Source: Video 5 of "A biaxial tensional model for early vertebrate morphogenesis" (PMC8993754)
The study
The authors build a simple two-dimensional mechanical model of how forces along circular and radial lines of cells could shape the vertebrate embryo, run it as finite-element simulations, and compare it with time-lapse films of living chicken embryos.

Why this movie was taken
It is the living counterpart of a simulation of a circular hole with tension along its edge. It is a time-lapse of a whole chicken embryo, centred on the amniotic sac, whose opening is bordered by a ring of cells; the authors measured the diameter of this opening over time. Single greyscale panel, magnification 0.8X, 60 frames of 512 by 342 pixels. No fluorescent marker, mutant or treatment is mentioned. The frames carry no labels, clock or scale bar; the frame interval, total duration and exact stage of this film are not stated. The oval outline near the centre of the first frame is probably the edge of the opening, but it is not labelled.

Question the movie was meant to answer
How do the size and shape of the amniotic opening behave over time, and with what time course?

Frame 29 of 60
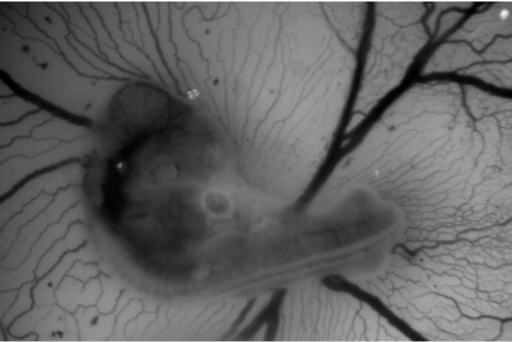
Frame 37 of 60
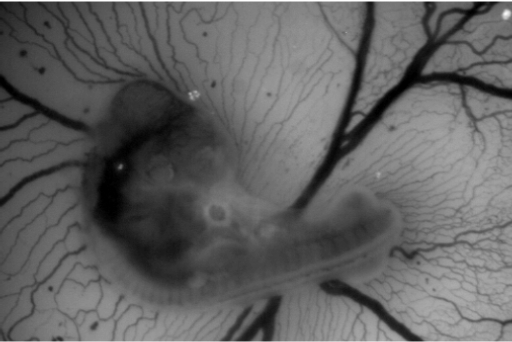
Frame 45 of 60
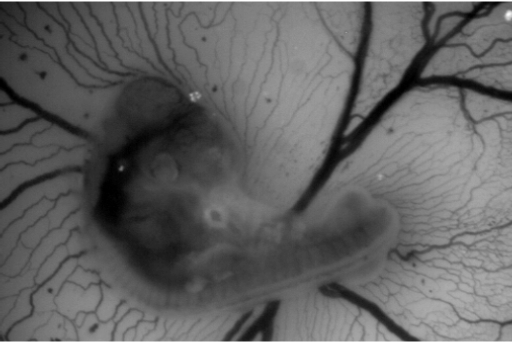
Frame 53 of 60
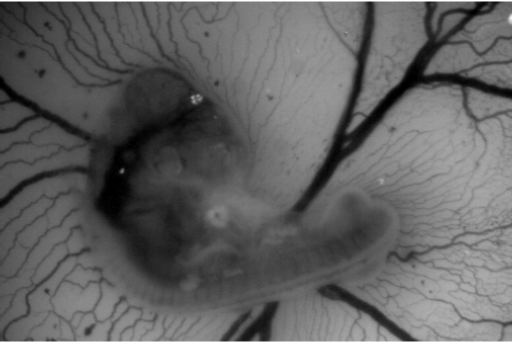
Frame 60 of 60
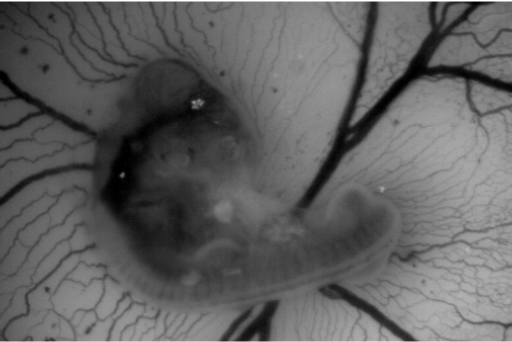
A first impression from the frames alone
The head and nearby yolk sac make brief, reversible jumps while the amniotic ring hardly responds. Seen: at frames 38 and 54 the top of the head and the round dark spot in the yolk sac beyond it shift toward the belly or tail side, and are largely back by frames 39 and 56. The ring moves much less, and at frame 38 slightly the opposite way. The four-dot particle drifts smoothly through both events, so a simple camera or stage jump does not explain them. A similar but slower-recovering shift occurs at frames 2-5. Inference: these may be spontaneous or passive head movements, or membrane relaxation after a disturbance. They act as unplanned mechanical tests: closure continues after the whole sheet is tugged. The notes treat displacement as drift and do not single out frames 38 and 54.

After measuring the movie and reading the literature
Chick embryo and yolk sac briefly shift together
In three separate frames of one film, a day-3 chick embryo and the vessel-rich yolk sac around it are displaced together and are almost back in the next frame, while the closing amniotic ring moves clearly less in only one of the three; whether the cause is living contraction or an outside disturbance is untested.

Two limits come first. Only one embryo at this stage and field is available, and nothing in the film separates a living contraction from a disturbance of the dish. Figure 5, whose panel c the text cites for this movie, was not opened.

A day-3 chick embryo lies beneath its closing amniotic opening. Most frames differ from their neighbours by about 1 pixel. In 3 of 58 testable frames (38, 47 and 54) the tissue is displaced by a field median of 3.6-5.2 pixels and is almost back one frame later; frame 50 is a smaller event and frame 2 an early settling shift. The first reader named 38 and 54 and missed 47.

The displacement is not confined to the head. Head, tail and distant vessels take part, and in all three events the field converges: 3-4% in area by robust frame-pair fits, 2.6-2.9% after neighbour correction. Translation is as large as convergence and no common centre exists. The event patterns resemble each other (r 0.60-0.89), but frames 32 and 59, with little motion, match the 54 pattern as well. Three bright dots move at most half a pixel in each event, which excludes a camera jump or zoom.

The claim that the ring hardly responds holds clearly in 1 of 3 events. At 54 it moves 0.6 pixels against 7.4 nearby; at 38, 2.8 against 3.4 with the vertical direction opposed to the head's; at 47, 2.7 against 2.8. Its fitted radius shows no clear step at 38 or 47, but scatter is about 1 pixel and the fit plateaus from frame 49. The claimed test of closure under load is therefore weak, and absent for 54.

I favour a passive elastic response to an outside disturbance (about 55%). The early settling shift and the recurrence of the pattern in ordinary frames fit this. Patchy haze, perhaps condensation, does not predict the jumps and counts against a simple condensation story. Active yolk-sac contraction (about 25%) fits convergence and return; muscular movement (about 12%) poorly explains distant vessels.

No counterpart appears in 0 of 5 other films, none comparable. The source passages, Fig. 6 and the whole supplement do not mention the events. The nearest paper opened, PMC10973335, describes spontaneous head contraction after dissection. What remains new is three one-frame shifts of embryo plus yolk sac in one embryo, probably a modest preparation effect. Second-scale films with temperature and vibration logged, and a contraction blocker, would decide.

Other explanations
1. Active contraction of the yolk sac/extraembryonic sheet, about 25%. For: 3 of 3 events converge and reverse; all three fall at frame 38 or later. Against: translation is as large as convergence; fixed points differ widely (572,232; 222,365; 410,355), pattern not unique to events; no contractile marker; n = 1 embryo.
2. Neuromuscular head/trunk movement, about 12%. For: largest motion at the head in 54; age near onset of motility (established knowledge, not verified here). Against: distant vessels converge; head and tail both shift tailward at 38.
3. Heartbeat sampled by sparse frames, about 4%. Against: expected in most frames, seen in 3 of 58.
4. Optical effect (fluid surface, depth, focus), about 4%. For: left-vessel contrast falls at 47, 54, 55, and head sharpness at 47, 54, 55; trunk at 47 and 55. These could also be motion blur or haze. Against: top-right sharpness unchanged; non-affine field with locally opposed directions.
5. Camera jump or zoom: excluded by the dots in 3 of 3 events. Shuffled frames: not supported (38 resembles other frames at r 0.81 or less), not formally excluded.

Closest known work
Nearest opened: PMC10973335 (keyword passages), same author. 'Following mechanical stimulation during dissection, the embryo may spontaneously undergo a contraction of the head accompanied by a retrograde flexure'; spurious movements and capillary flows are left to settle. Same: transient motion in a dissected chick embryo preparation (electrical experiments include day 3, HH20). Differs: head, vitelline membrane removed and amnion torn. Left as new: repeated one-frame displacement of embryo plus yolk sac, 3 events in one embryo.
PMC9674774 (keyword passages): contraction and relaxation in the nasal region; different tissue and view.
PMC3960272 (keyword passages): amnion fold forms as the head sinks; no brief displacement in those passages.
PMC10241863, PMC9490332, PMC13547755 (search openings only): vitelline membrane tension and edge adhesion.
No search hit matched; openly licensed titles and abstracts only.

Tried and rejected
- Patch tracking of the four-dot particle followed the background; replaced by bright-spot centroids.
- Camera jump or zoom: rejected. Shuffled frames: not supported.
- Blur of the four dots at 47 and 54: dots look similar in crops; the background behind them changed.
- Global defocus: top-right sharpness unchanged, though left, head and trunk regions lose some.
- Haze as driver: no correlation with jump size.
- Common contraction centre: not found; event pattern not unique to events.
- Ring radius as a test of closure under load: too coarse, about 1 px scatter; poor fit while the opening is oval and after frame 49.

